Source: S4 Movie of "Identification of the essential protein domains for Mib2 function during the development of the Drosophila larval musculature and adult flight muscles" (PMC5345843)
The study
The authors test which parts of the Mib2 protein matter in muscle, using deletion constructs in embryos and new chemically induced mib2 alleles, and film muscles in living pupae during metamorphosis.

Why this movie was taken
It shows one intact pupa homozygous for the allele mib2 S1259, for comparison with non-mutagenized controls and other mib2 genotypes. Mhc-tau::GFP labels muscles; tinC*-GFP is active in the dorsal vessel (heart). Both are GFP, shown in one grey channel. Single panel, dorsolateral view according to the caption, anterior apparently to the left. Confocal, 10x objective; stacks of 25-32 sections, 7-8 µm apart, every 5 min at 22°C. The clock (h:min:s) runs from -2:00:00 to 65:00:00; zero is the onset of abdominal compaction. Scale bar 100 µm. Filled arrowheads, where drawn, mark thoracic larval muscles that serve as templates for the dorsal longitudinal flight muscles.

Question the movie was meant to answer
What happens to the larval and developing adult muscles of thorax and abdomen in this mutant during metamorphosis, and when, if at all, does it differ from controls?

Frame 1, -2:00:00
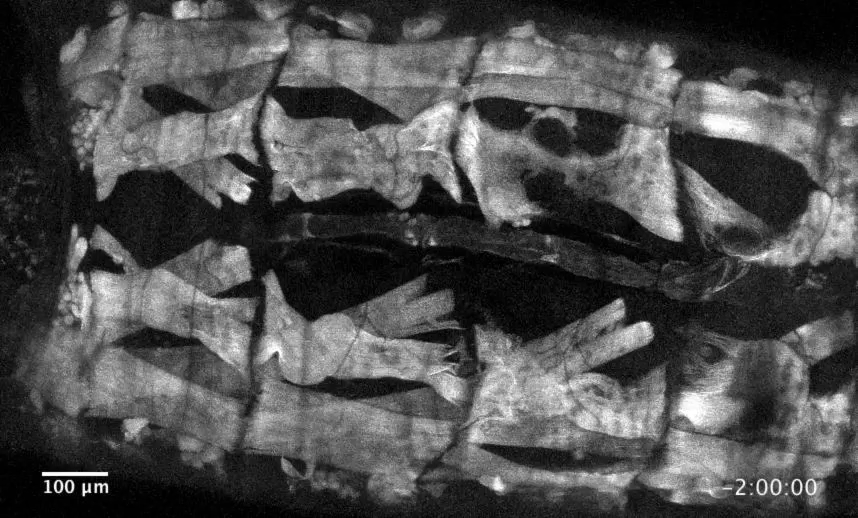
The pupa is about to remodel its musculature while still carrying its larval body-wall muscles. Each is a multinucleate fibre anchored through tendon cells at segment borders, and Mhc-tau::GFP, which binds microtubules, shows its extent. In normal metamorphosis most larval muscles break down and myoblasts build adult ones, while three larval muscles per side in the thorax survive as templates for flight muscles. In the dorsal abdomen the superficial external obliques are doomed and begin to break down before head eversion, whereas the deeper internal obliques persist (PMC4855724). In embryos, loss of Mib2 is known to compromise muscle integrity, so this mutant tests whether the S1259 product can sustain muscles through this transition.

Two hours before compaction, lateral bands span between segment borders, flanking the fainter tubular dorsal vessel. Medial sheets, probably external obliques, are bunched, curved or pierced by rounded gaps, and left and right differ. Controls at this stage also have crumpled medial sheets, though I don't see such rounded gaps there, so this is probably early programmed histolysis and can't be assigned to the mutation. The blunt oblique fingers pointing toward the heart are probably internal obliques: controls have the same shapes, so they needn't be torn fibres. Thoracic templates are not identifiable here.

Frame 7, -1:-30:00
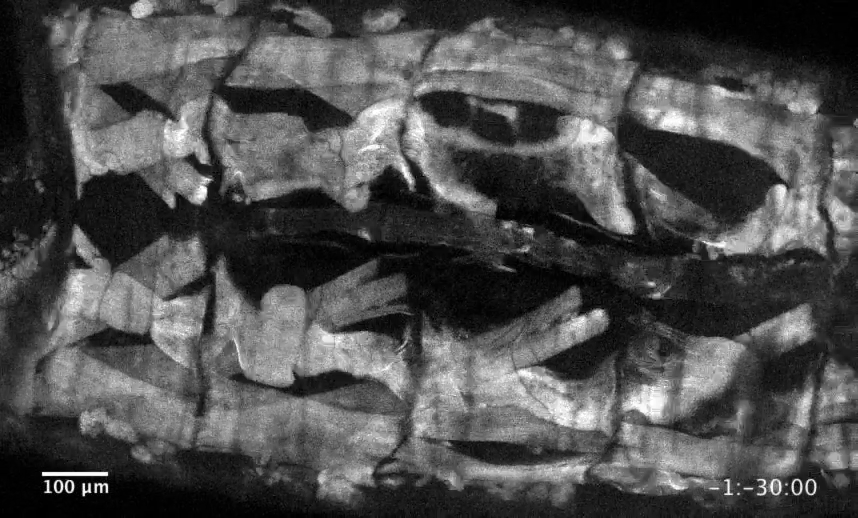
The abdominal musculature can still generate force, but several of its medial sheets are losing form. The body wall moves forward, mostly in the last ten minutes. The foremost visible segment shortens while the segments behind keep nearly the same length, so this looks like a local contraction or shift of the animal rather than compaction. Lateral muscles still span their segments and probably transmit the pull, while medial sheets fold and bunch, including a rounded bulge that becomes more pronounced.

In the third visible segment, one medial sheet thins through its middle and its gap enlarges steadily, leaving bright material at both ends. That fits a doomed external oblique coming apart, by early histolysis, rupture or both, though part of the sheet may have left the imaged depth. The blunt oblique fingers on the opposite side barely change while sheets beside them deform. These are probably persistent internal obliques, so the breakdown follows muscle identity more than general damage. The heart tube shifts beside them but remains present.

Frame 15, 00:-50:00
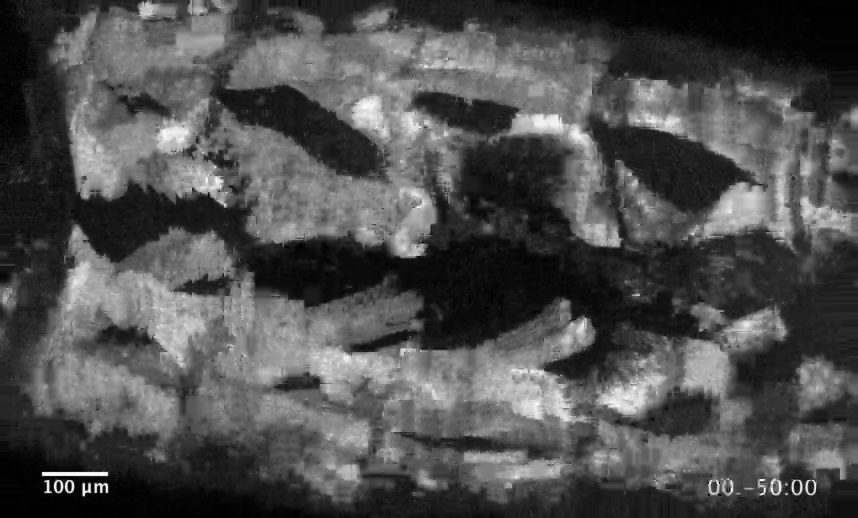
The abdominal muscles still pull on the body wall, but the failing sheet in the third visible segment is giving way. Its anterior arm, which had curved toward the heart, is lost from view mainly between about -1:10 and -1:00. The thin strand bridging its two ends then fades at its anterior side, while bright material thickens at the posterior attachment. That fits rupture or detachment followed by recoil in a muscle already undergoing histolysis.

This segment also shortens: its front border shifts slightly backward while its rear border and the segments behind move forward. Lateral muscles still span it and probably supply the force, in movement that precedes compaction proper. On the opposite side, the rounded bulge in the second segment flattens, so it was probably a reversible fold. The blunt obliques there keep their shape through the movement, as anchored, persistent fibres would. Increasing image smearing hides fine structure, so the heart's faintness is not evidence of its loss.

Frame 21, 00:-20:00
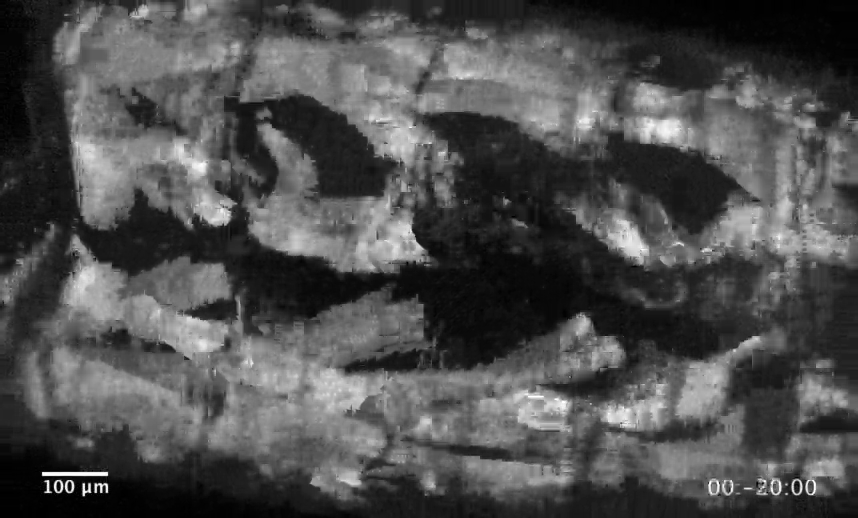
A second medial sheet is now losing its hold. The sheet in the second segment, until now broadly joined to its anterior border, starts to pull away by about -40, and a gap then opens so that only a narrow tongue still reaches forward. Its body stays bright and continuous and bunches toward the still-held posterior end, as expected if the anterior attachment gives way and the fibre recoils. Histolysis has probably weakened it first.

In the third segment, the strand between the two gaps disappears, joining them, and the posterior remnant gathers into a rounded clump. Both failures accompany back-and-forth body-wall movement. One blunt oblique on the opposite side briefly shortens and swings toward the midline, then recovers, which fits an attached muscle contracting. Lateral muscles remain continuous and probably provide much of the force. In controls, medial sheets also come loose and crumple in the last hour before compaction, so this release is probably normal dismantling of doomed external obliques rather than evidence of a Mib2 defect.

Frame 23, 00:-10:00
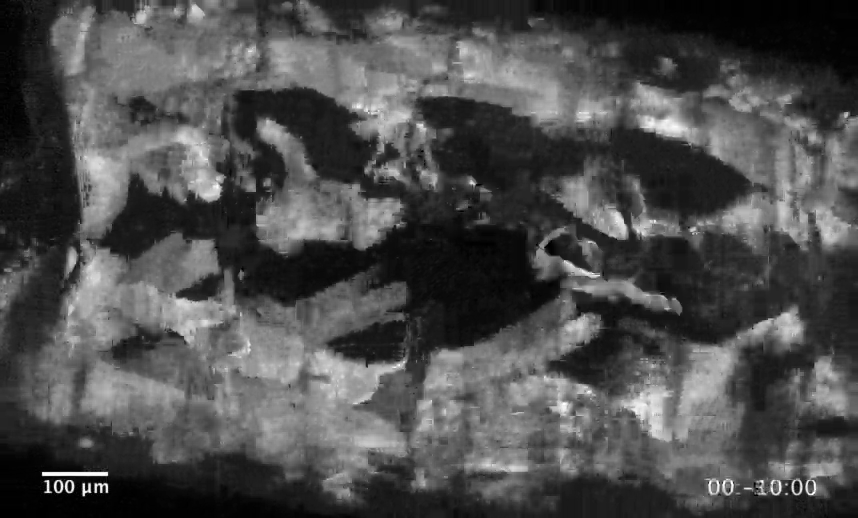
A curled band and a separate strand become prominent near the midline behind the third segment's gap, probably muscle already released from the body wall. A fainter ring lay farther back at -20; if it is the same material, it moved forward by over 100 µm, far more than the neighbouring wall, as expected of loose tissue carried in haemolymph. It could instead be material rising into the imaged depth, or a displaced part of the heart, since both reporters are GFP.

The border behind the second segment moves forward by roughly 30 µm on the damaged side, and the torn medial sheet there shortens with it. Its narrow anterior tongue persists, so this is body-wall contraction more than further tearing. The blunt fingers on the opposite side also shift but keep their form, while lateral muscles remain continuous and probably supply the force. The damage is still selective, and this is not yet a general histolysis.

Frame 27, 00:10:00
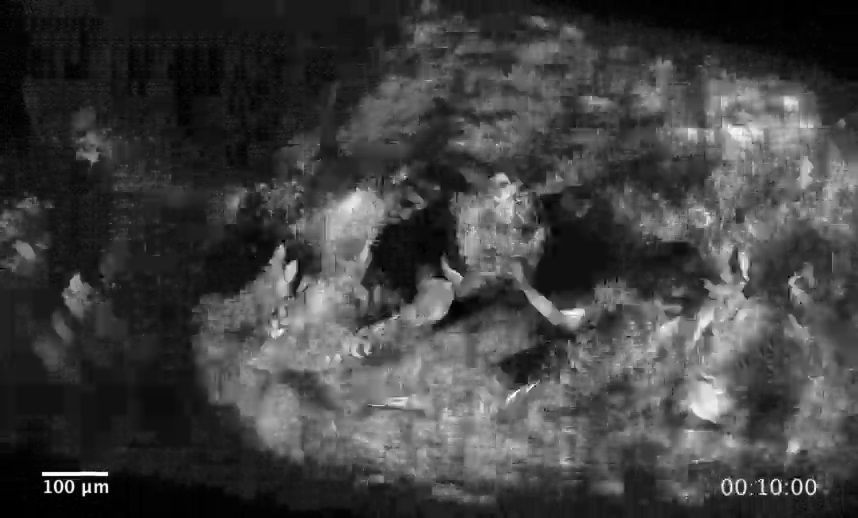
Abdominal compaction has started, so enough muscle still works to drive it despite the released sheets. At zero, the body wall has drawn in from the case at the front of the damaged side and at the rear, while the obliques opposite keep their form. The torn sheet in the second segment loses more hold: its front edge and tongue retreat by roughly 70 µm toward the still-held posterior end, as expected of a released fibre under load. The curled band and strand change shape within ten minutes, again like loose tissue.

Most displacement follows by 0:10. The front of the abdominal tissue withdraws backward by about 250-350 µm, and its rear again occupies the tail end. Controls shift in the same way within the same ten minutes. In other work, such rapid abdominal movement with a posterior shift marks the start of head eversion (PMC4855724), so this step begins on schedule. The head itself isn't resolved in this field.

The muscles become a crowded mass with bright slivers and rounded pieces, probably folded fibres plus loose fragments. Fast movement blurs the stack, so vanished borders don't prove histolysis, and I can't match individual muscles.

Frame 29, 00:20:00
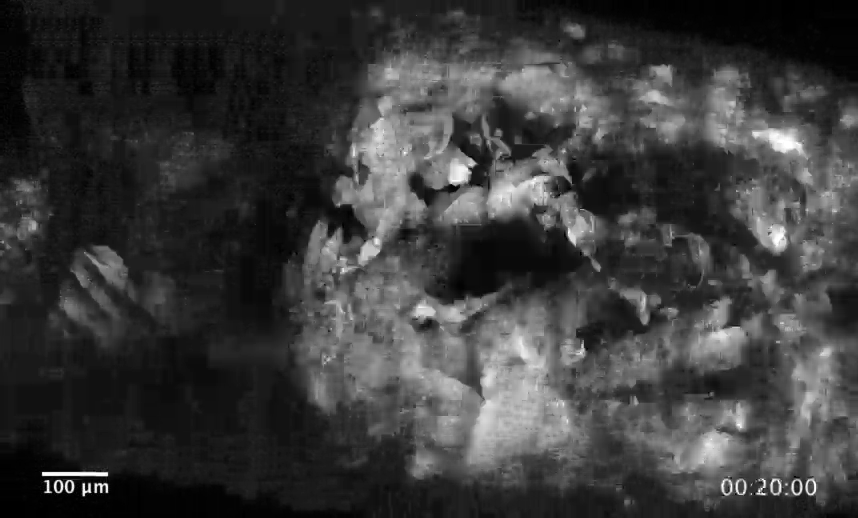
The abdomen is still compacting, so the remaining attached muscles keep generating useful force despite the damage. The flank whose front lagged at 0:10 withdraws roughly another 150 µm, while the other flank's front moves much less, leaving the two more nearly level. The rear stays against the tail end, so the labelled tissue shortens rather than simply sliding backward.

On the flank that moved most, a broad, continuous muscle sheet now shows a sharp border and is probably among the fibres still carrying load. Nearer the midline, slender free-ended fibres project from the front and rounded pieces crowd around a large muscle-poor space. Detached fibres carried and folded by compaction would look like this; histolysis could contribute, but ten minutes is short for it to account for the rearrangement.

Far ahead of the abdomen, a bundle of parallel oblique bands becomes clear, probably surviving thoracic larval muscle. It is uncovered as the abdomen leaves the front of the case, in the place where controls show their flight-muscle templates at the same clock time.

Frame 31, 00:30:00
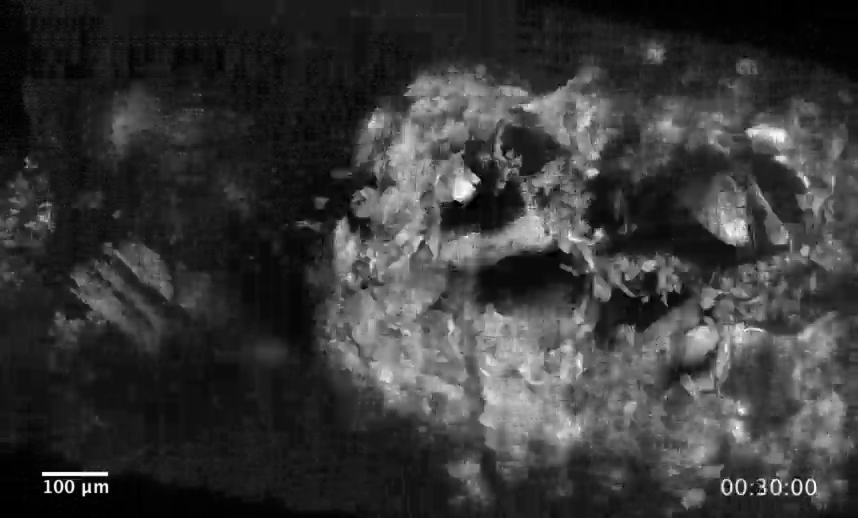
Compaction is slower in this interval, while the abdominal surface crumples. The front of the abdomen withdraws only about another 25-65 µm, and its outline becomes more rounded. Some force must still be acting, but the broad sheet I suggested was carrying load loses its smooth face and sharp border and now looks lumpy. It has probably folded or tilted, and motion blur adds to the broken look, so this isn't evidence of widespread fragmentation.

Many small rounded pieces now fill the front and line the midline spaces, and a few lie isolated just ahead of the abdomen. These are probably fragments of the medial muscles loose in the haemolymph. In normal pupae the external obliques are already shattered once the contractions of this stage settle (PMC4855724). Between two muscle-poor spaces, a kinked band has straightened into a continuous strip, either surviving muscle or the heart tube.

The bundle far ahead keeps parallel, straight bands and shifts back by some 35 µm, so breakdown remains regional. About three bands would suit flight-muscle templates.

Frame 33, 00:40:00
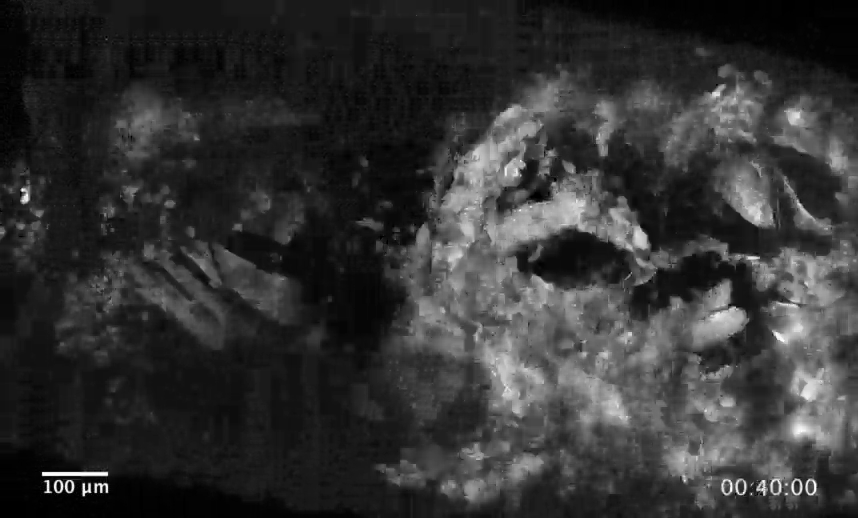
Compaction picks up again after a slower ten minutes, so it proceeds in pulses. The abdominal front withdraws by roughly another 110-150 µm, while rounded muscle masses near the rear move back much less, so the abdomen is still shortening along its length. Some attached muscle must still be pulling, although I can't identify which. The strip between the two muscle-poor spaces becomes shorter and broader but stays continuous, as expected of a flexible band or contracting fibre under compression. It could still be muscle or heart.

The thoracic bundle now moves back by about 100 µm with the abdominal front, so the pull probably reaches the thorax through the connected body wall. Its bands stay straight and parallel and spread apart, with two narrow bands and a broader one distinct. This strengthens the case for intact larval muscles, probably the flight-muscle templates. Small rounded bodies become clearer around them, probably muscle fragments carried forward in displaced haemolymph, as similar bodies appear in the thorax of controls at this stage, though local breakdown could also produce them.

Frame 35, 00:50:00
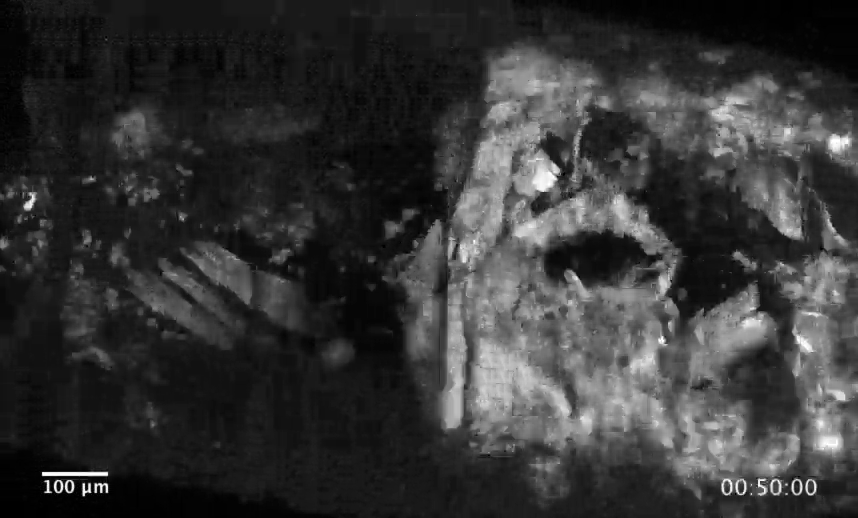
The abdomen keeps moving backward, but with less overall shortening. Its front on one flank, the muscle-lined space near the midline and muscle masses farther back retreat by about 15-40 µm. The rounded front flattens, and a narrow band sharpens across it, probably body wall or muscle gathered into a transverse fold.

Within the abdomen, the arch of tissue beside the midline space stays continuous and curves around its rear. Behind it, the thin strand separating two muscle-poor spaces disappears apart from a short piece, and the spaces merge. The strand may have torn under strain, although it could have left the imaged depth. A slender free end now projects into the midline space, as loose or detached muscle would.

The thoracic bundle hardly moves back this time, so its coupling to the abdomen looks weaker. Its straight, parallel bands become better resolved, supporting intact larval fibres and probable flight-muscle templates.

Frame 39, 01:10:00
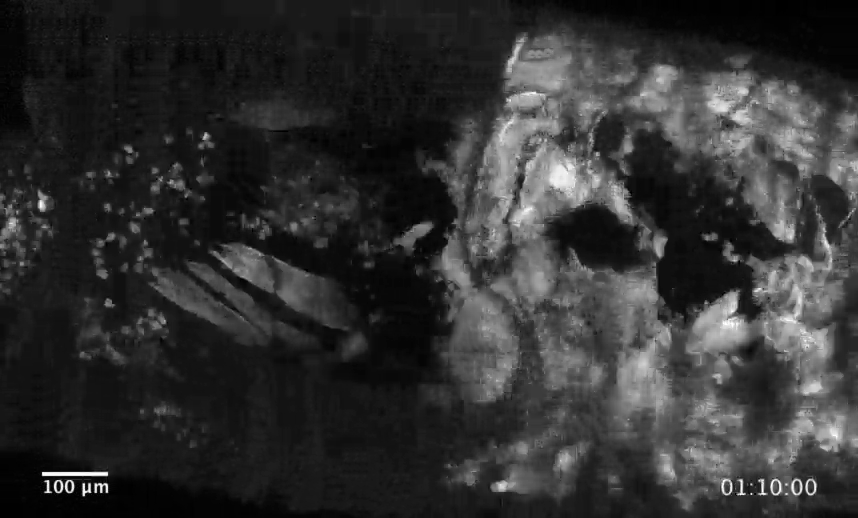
The abdomen creeps back by about 20-30 µm until 1:00, carrying the thoracic bundle with it, and then a different movement reshapes it mainly sideways, so some muscle can still pull. Between 1:00 and 1:10 the midline space shifts about 25 µm across the body while the front hardly retreats, and the sharp transverse band gives way on one flank to rounded lobes. That quick change supports the band being a temporary fold, with soft or bunched tissue bulging as tension shifts.

Farther back, an oblique muscle that was still a distinct band at 1:00 becomes a short, rounded lump, while the muscle-poor space beside it widens. Contraction or tilting during the same movement would explain both; its form is that of a persistent internal oblique, so I don't take this as detachment.

The thoracic bundle moves back by nearly 40 µm in all, so its coupling to the abdomen has not been lost. Its bands keep their length and straight shape, unlike the abdominal muscles. Rounded bodies around it are more distinct and are probably muscle fragments, some perhaps inside haemocytes.

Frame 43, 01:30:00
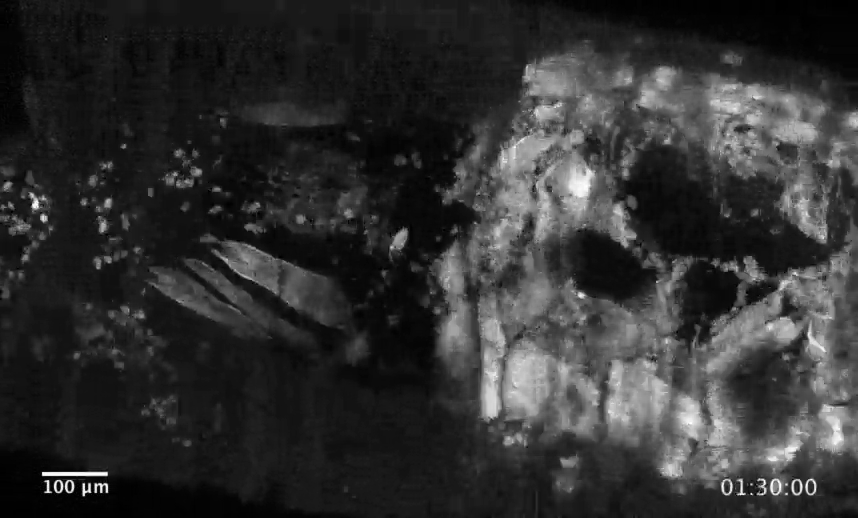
The abdomen moves once more, mostly before 1:20, and then largely settles, so some attached muscle still pulls. The midline space shifts by roughly 40 µm, mainly toward the flank with the rounded lobes, whereas the front of the other flank retreats only about 20 µm. This roughly reverses the sideways shift of the previous ten minutes. The lobes give way to a narrow transverse band backed by block-like muscles in series, so that flank has folded and tilted rather than lost its muscle.

Farther back, the shortened lump is an elongated oblique band again by 1:20 and stays so, which supports a reversible contraction or tilt. Around the muscle-poor spaces, small rounded pieces become a thin, beaded bridge by 1:30, probably debris or tissue remnants caught on strands or moved into the imaged depth.

The thoracic bundle hardly moves and its bands stay straight, so this contraction pulls on it little. Rounded bodies nearby change their arrangement, as loose fragments or haemocytes in moving haemolymph would.

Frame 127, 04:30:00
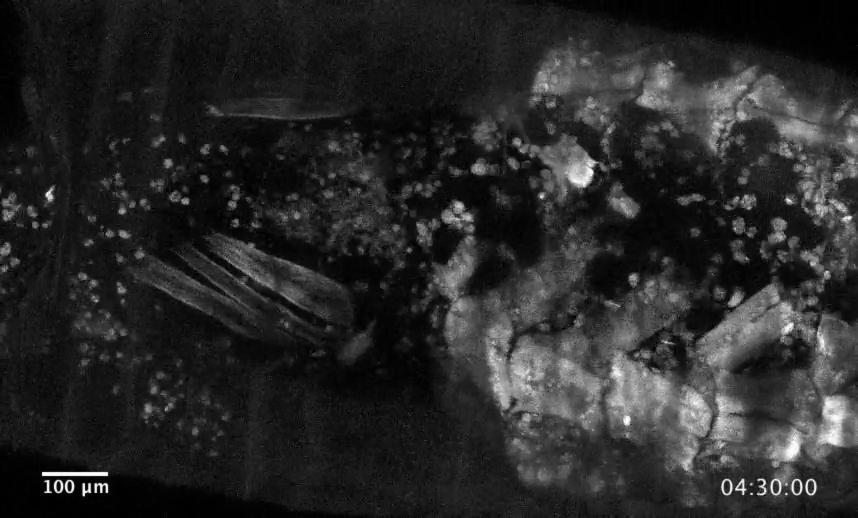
Rapid contraction has given way to slower, selective muscle breakdown. The abdominal front barely moves, but medial muscles are dismantled. The beaded bridge is already broken into separate spindle-shaped bodies by 2:40, and more rounded pieces then scatter through the midline space. Loss this gradual, without contraction, fits histolysis, and in normal pupae the external obliques break into such pieces at this stage (PMC4855724). Some pieces may be inside haemocytes. One oblique muscle keeps a distinct body and bright, blunt end until about 3:20; by 4:30 its body is hard to see among debris, but the bright end stays in place, so the fibre may be shortened or partly below the imaged depth rather than destroyed.

Lateral muscles still meet at sharp segment borders, and another oblique muscle stays straight.

The authors' arrowheads confirm the thoracic bundle as flight-muscle templates: three on this side, with one on the other also marked. All survive, as in controls. Their lengthwise streaks are sharper at 4:30, perhaps the start of splitting, as normal templates do, or simply clearer imaging. So far this mutant spares the templates.

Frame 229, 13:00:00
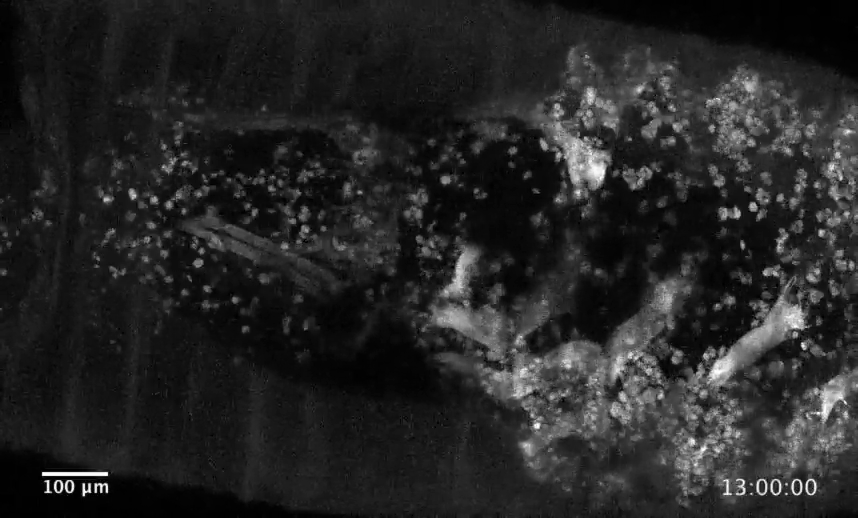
Histolysis now reaches the lateral abdominal muscles on both flanks. They keep sharp segment borders until about 7:20, turn granular by 8:40 and are largely rounded pieces by 10:10, with little body-wall movement. This matches normal timing: lateral external obliques usually break up 5-10 h after head eversion begins (PMC4855724). Debris and phagocytes can't be distinguished here.

A series of oblique muscles outlasts them, probably the internal obliques that normally persist into adulthood. They narrow, as these muscles do when they atrophy early in normal metamorphosis (PMC4785973). One becomes a spindle whose medial end is blunt at first and carries fine fringes by 11:40, either projections of remodelling muscle or a frayed attachment. On the opposite flank, the bright end that stayed in place at 4:30 lengthens into a visible muscle by 10:10.

The flight-muscle templates show several narrower strips around 8:40, consistent with the splitting that controls also show, then fade until two dim strands remain at 13:00. Their brightest signal falls by about a third from 3:00 to 12:30, much as in a control, so fading alone is probably normal loss of larval reporter or structure, not degeneration.

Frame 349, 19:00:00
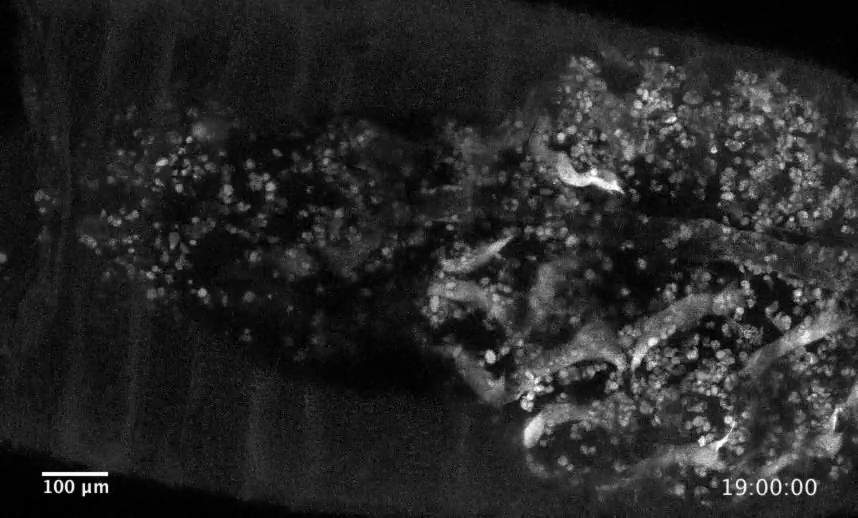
The flight-muscle templates are lost, abruptly. On the side facing us, two dim strands about 250 µm long still span the thorax at 14:20; by 14:40 they have ragged edges and small holes, and by 15:00 only an oval stub about 80 µm long remains, which rounds into a clump. Shortening to a third within forty minutes fits rupture or lost attachment with recoil in a degenerating fibre, not slow fading or greater depth. The asterisks at the template sites on both sides at 18:00 mark the absence. In controls, a dim, straight template remains at this site through 18:00, so this is a clear departure from normal. Since templates normally fuse with myoblasts to build the dorsal longitudinal flight muscle, that muscle may fail to form.

Abdominal oblique muscles survive while debris disperses around them as separate globules. The fringed muscle becomes long and smooth by 18:00, so the fringes didn't lead to detachment. On the opposite flank, the blunt muscle thins into a curved, pointed spindle, as atrophy or loss of one attachment would produce.

A faint tube emerges along the midline by 16:20, probably the intact heart, now cleared of overlying debris or shifted in depth.

